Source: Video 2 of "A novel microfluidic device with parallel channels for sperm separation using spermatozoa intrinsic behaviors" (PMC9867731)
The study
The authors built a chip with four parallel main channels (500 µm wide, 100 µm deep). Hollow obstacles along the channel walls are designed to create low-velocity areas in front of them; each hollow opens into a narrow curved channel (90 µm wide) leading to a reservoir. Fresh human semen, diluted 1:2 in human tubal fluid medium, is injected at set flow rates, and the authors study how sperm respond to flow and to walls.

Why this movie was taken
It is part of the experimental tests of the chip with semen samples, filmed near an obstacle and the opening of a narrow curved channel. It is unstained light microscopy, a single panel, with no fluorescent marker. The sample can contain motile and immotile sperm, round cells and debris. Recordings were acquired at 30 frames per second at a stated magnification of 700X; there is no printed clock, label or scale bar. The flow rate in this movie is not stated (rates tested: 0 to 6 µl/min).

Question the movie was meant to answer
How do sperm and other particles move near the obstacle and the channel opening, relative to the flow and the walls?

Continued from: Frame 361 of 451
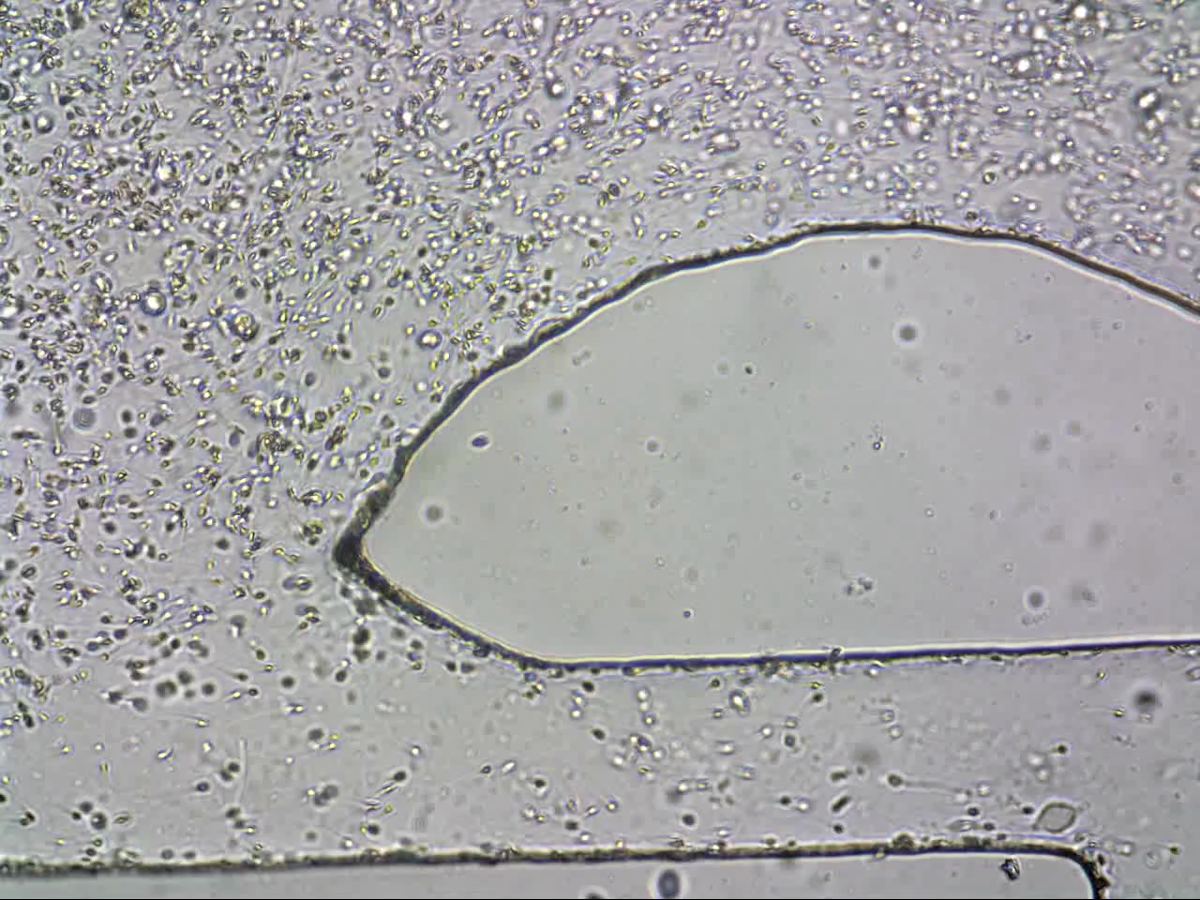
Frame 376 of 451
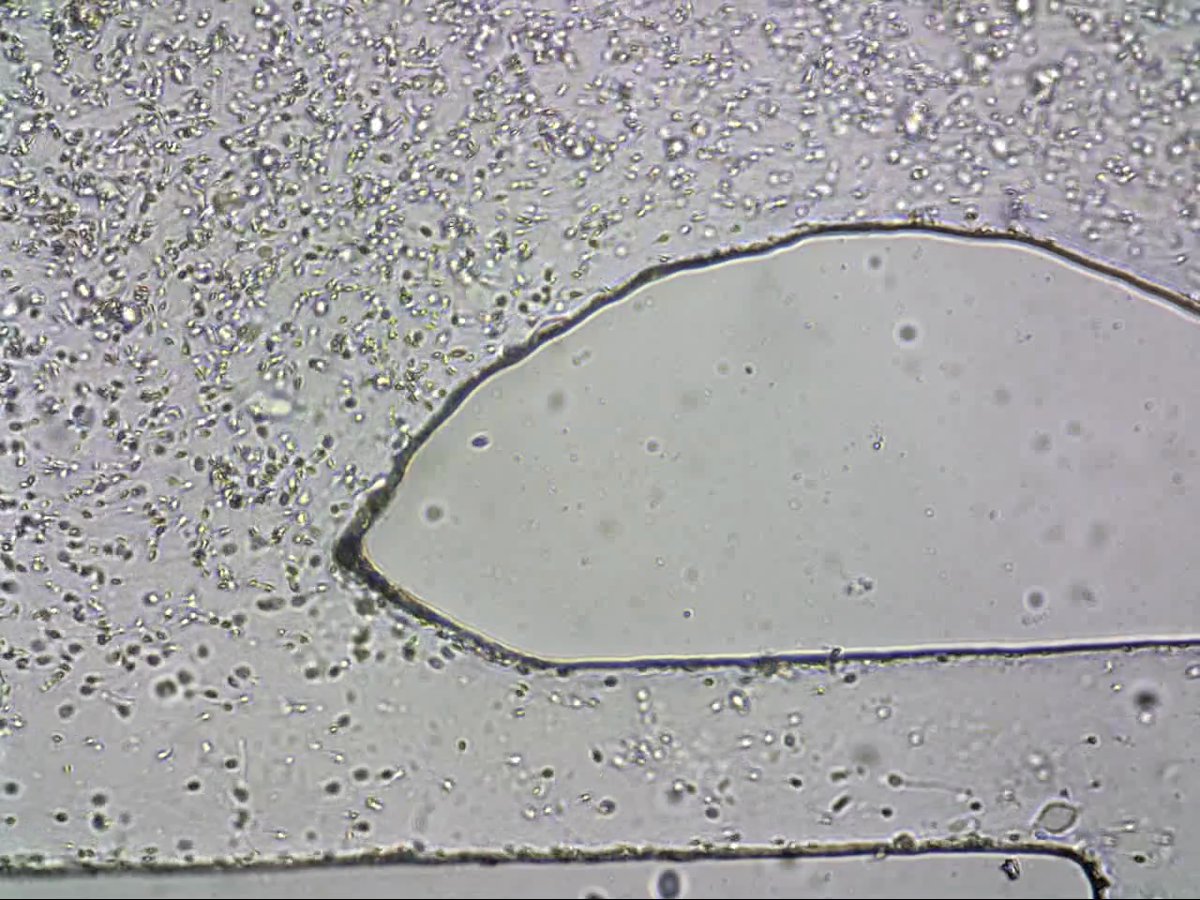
The stream keeps sweeping free cells past the nose at a steady 45 to 50 µm/s. The ringed body drifts about 12 µm in 0.5 s, near 25 µm/s on my earlier scale, probably in slower fluid near the floor or ceiling.

A loose group of dark sperm heads near the clump appears to shift together toward the nose side, leaving behind a smooth, pale, elongated body. The clump may therefore be one stuck object with sperm passing over or around it, rather than a solid mass of cells. Moving as a group favours carriage by flow, perhaps with some sperm stuck to one another.

Close against the obstacle's upper face, a faint cell, probably a sperm, creeps toward the crest at roughly 14 µm/s while cells only slightly farther out are swept the other way. Advancing upstream in the slow fluid at a wall is what rheotaxis with boundary-following would produce. In the side passage about a dozen heads move inward along the far wall and two outward, and interior sperm travel both ways at up to 65 µm/s. The body at the crest, the tethered sperm and the diamond-shaped body hold.

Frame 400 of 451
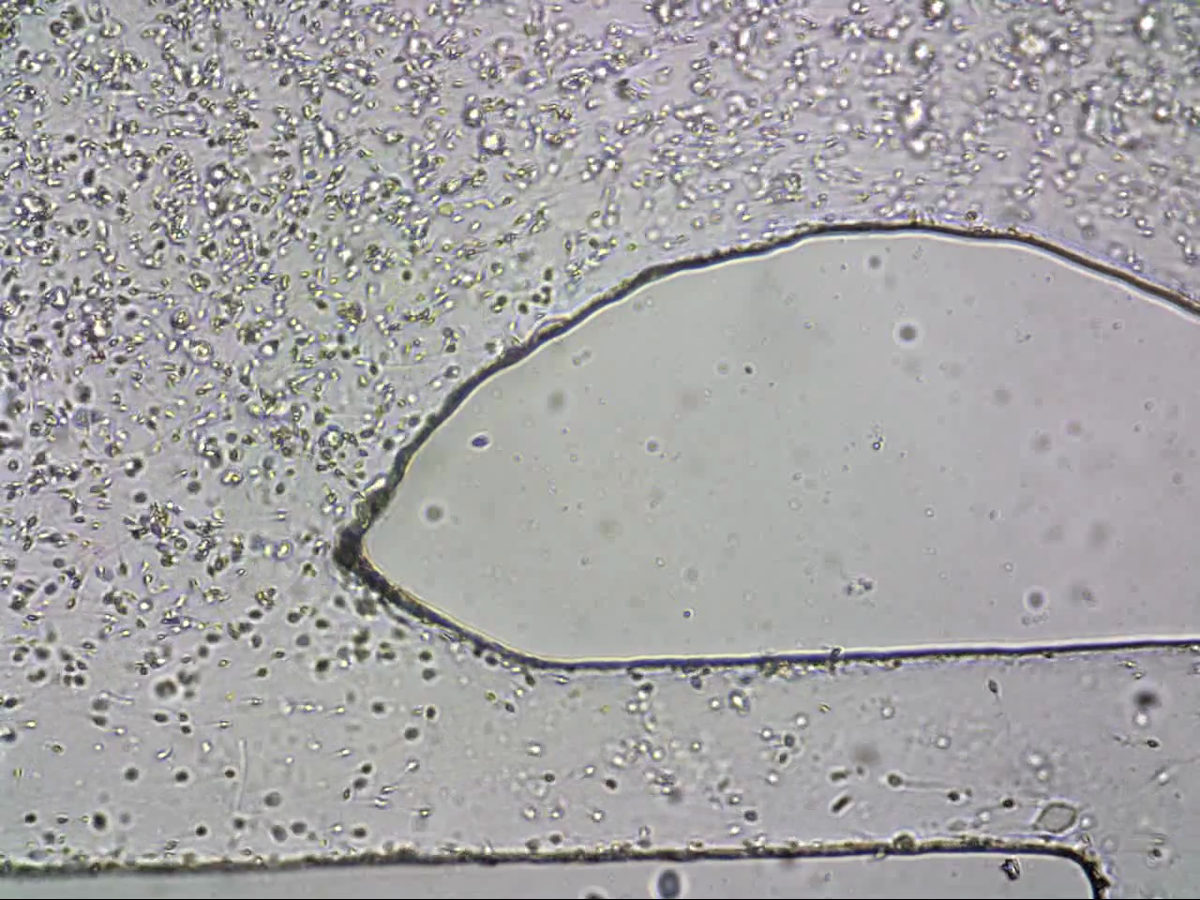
The stream carries sperm as groups as well as singly. A loose cluster of dark heads off the nose travels about 45 µm toward and past it in 0.8 s, roughly 55 µm/s on my earlier scale, while largely holding together. Such cohesion favours drift of an agglutinated clump, perhaps stuck together by seminal proteins or mucus, over coordinated swimming; its speed is close to that of the free heads around it, near 47 µm/s. A bright elongated body farther from the obstacle covers about 25 µm, near 30 µm/s.

Midway, the main channel appears frozen for about 0.2 s while cells in the side passage still change position. A real halt would also have let swimmers in the channel move, so this is a recording fault rather than a pause in flow.

In the passage about 16 heads advance inward along the far wall at just over 20 µm/s, and two go out; elsewhere some 15 move inward and 7 outward, up to 70 µm/s. A dark head passes the tethered sperm's tail. The body at the crest, the tethered sperm and the diamond-shaped body hold.

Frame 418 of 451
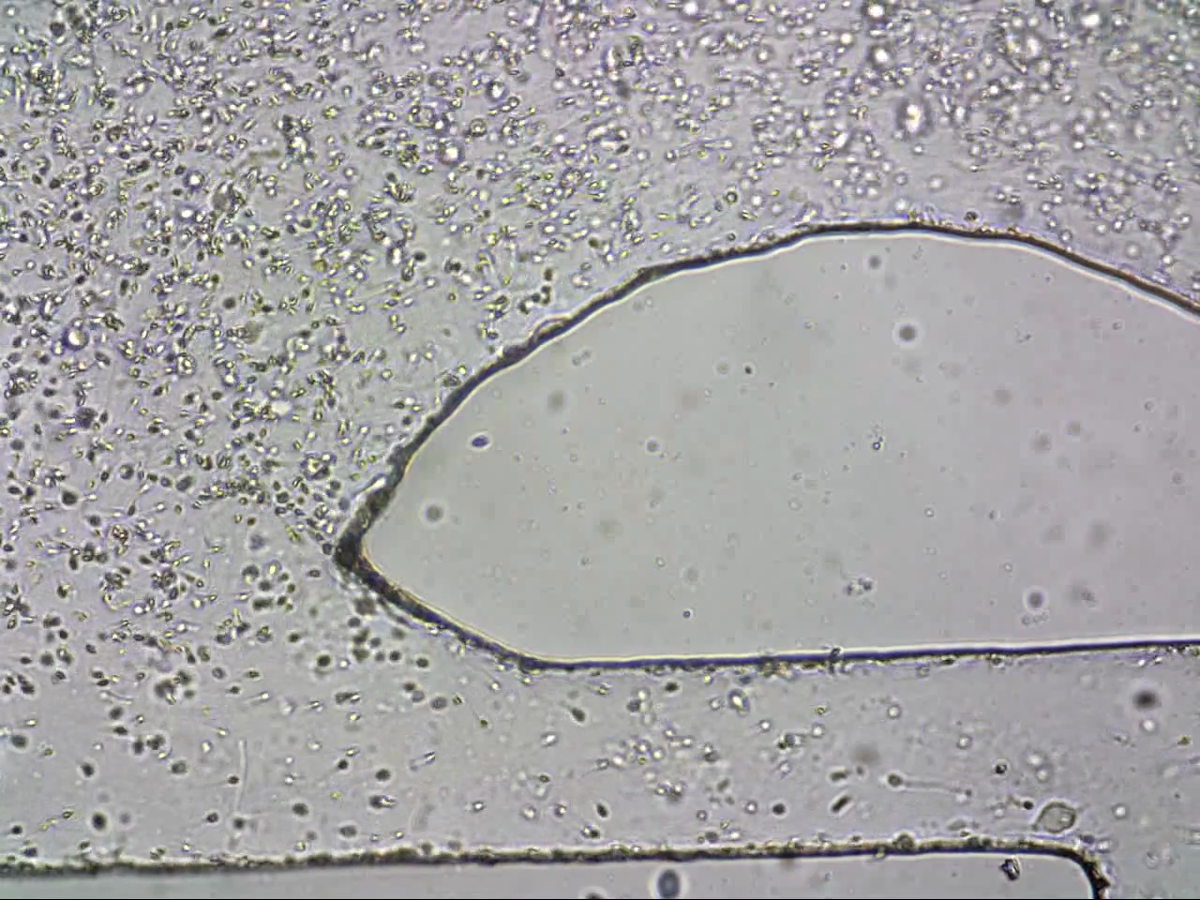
The flow still carries the sperm cluster off the nose, and the cluster is now loosening. Over 0.6 s its dark heads travel about 25 to 30 µm farther from the obstacle, near 40 to 50 µm/s on my earlier scale, and spread apart as they go. Weak sticking between cells, shear across the drifting group and sperm beating free could each explain that. Free heads beside it drift at a similar 42 µm/s. A bright round body in the crowded channel and an elongated one farther upstream move only about 10 to 14 µm, probably because they ride in slower fluid nearer the floor or ceiling.

The grey body among the crowded sperm and the body at the crest hold. In the side passage, the head that passed the tethered sperm's tail has moved on. Every moving head along the far wall, about 13, goes inward at roughly 25 µm/s. In the interior about 15 sperm move inward and nine outward, so the passage gains sperm mainly by the wall route, though cells are still too few for visible accumulation.

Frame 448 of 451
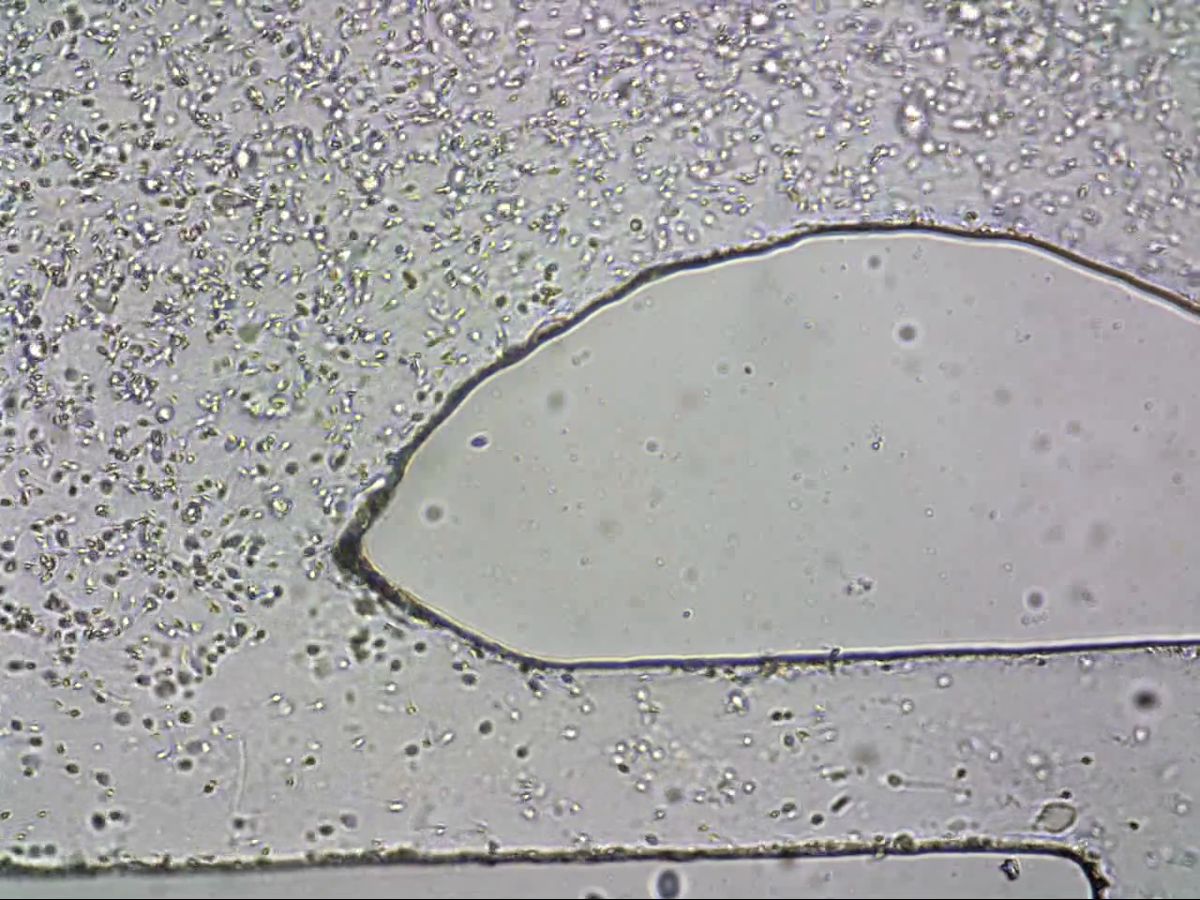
The stream ends the movie carrying free cells away from the crest at speeds that probably depend on their depth, while adhesion holds a minority and swimmers work the side passage. Free heads off the nose drift at about 46 µm/s, clearly faster than in the first seconds. Over 1 s, one bright round body off the nose drifts only about 18 µm on my earlier scale, whereas another, upstream of it, covers about 35 µm. Two grey bodies among the crowded sperm, the pale clump off the nose and the body at the crest hold throughout.

In the passage, the tethered sperm and diamond-shaped body stay anchored. About 14 heads advance inward along the far wall at nearly 30 µm/s and three go out. Some 17 others move inward, including one that swims from the mouth to the start of the flat face at about 60 µm/s, and five leave. A faint cell against the obstacle's upper face has kept creeping toward the crest, against the stream. Passive carriage thus explains the main channel, but active, wall-guided swimming explains entry. Rheotaxis may help sperm at the mouth, though boundary-following alone could account for the rest.

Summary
Two regimes meet at the obstacle. In the main channel a stream carries sperm, round cells and aggregates past the crest and nose, while adhesion holds a minority. In the side passage, sperm swim: many enter along the far wall, others cross the interior or leave along the flat face.

Free heads off the nose drift at about 27 µm/s in the first second and 40–50 from about 4 s on, if the passage is 90 µm wide. The stream dips near 7.4 s and, more sharply, near 10.5 s, to about 22 µm/s. Passage swimmers keep their pace (median 25–32 µm/s) through both, so the stream is not what moves them. Other apparent pulses come from each image being held for about 0.1 s, and a freeze near 13.1 s is a recording fault.

From about 12.5 to 13.9 s, a loose sperm cluster drifted past the nose and spread. The tethered sperm and several other bodies never moved.

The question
Largely answered. Relative to flow, unpropelled bodies follow the main stream (frames 44, 244, 265). In the passage, sperm move in opposite directions at up to 85 µm/s, some head first with tails trailing (frames 230, 340), so no single current carries them, although a weak drift cannot be excluded. Relative to walls, tracks within about 5 µm of the far wall ran inward about 107 times and outward about 7 times over the movie, usually at about 20 µm/s. Near the mouth they ran against fluid moving outward a few tens of micrometres away.

Rheotaxis is supported but not isolated. Slender sperm at the nose faced upstream with tails trailing, yet slipped back (frames 31, 44), and a faint cell on the obstacle's upper face crept upstream (frames 376–439). The stream's speed lies within the 22–102 µm/s reported to encourage human sperm rheotaxis (PMC8443654). Inside the sheltered passage, boundary-following alone could guide sperm. No sperm was seen turning from drift to upstream swimming, and the flow rate is not stated.

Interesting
1. The two passage walls carry different traffic. The far wall is almost all inward; the flat face is mixed (about 15 inward, 17 outward), and its outward sperm are faster (median near 48 against 30 µm/s). Sperm may enter by one wall and return by the other, or faster cells may circulate first. The asymmetry is clear, its cause a guess. Repeating it without flow and in a mirror-image chip would separate flow, geometry and swimming handedness.

2. The passage stays sparse despite steady entry. Sperm leaving, and onward movement beyond the field, could both explain this. Counting crossings at the mouth and at the reservoir for minutes, with killed sperm or beads as controls, would settle it.

3. The drifting cluster held together, then loosened (frames 376–418). This could be weak agglutination by antibodies, seminal proteins or mucus, or chance proximity. Confidence is low. Washed sperm, antisperm-antibody testing and graded shear would distinguish these.

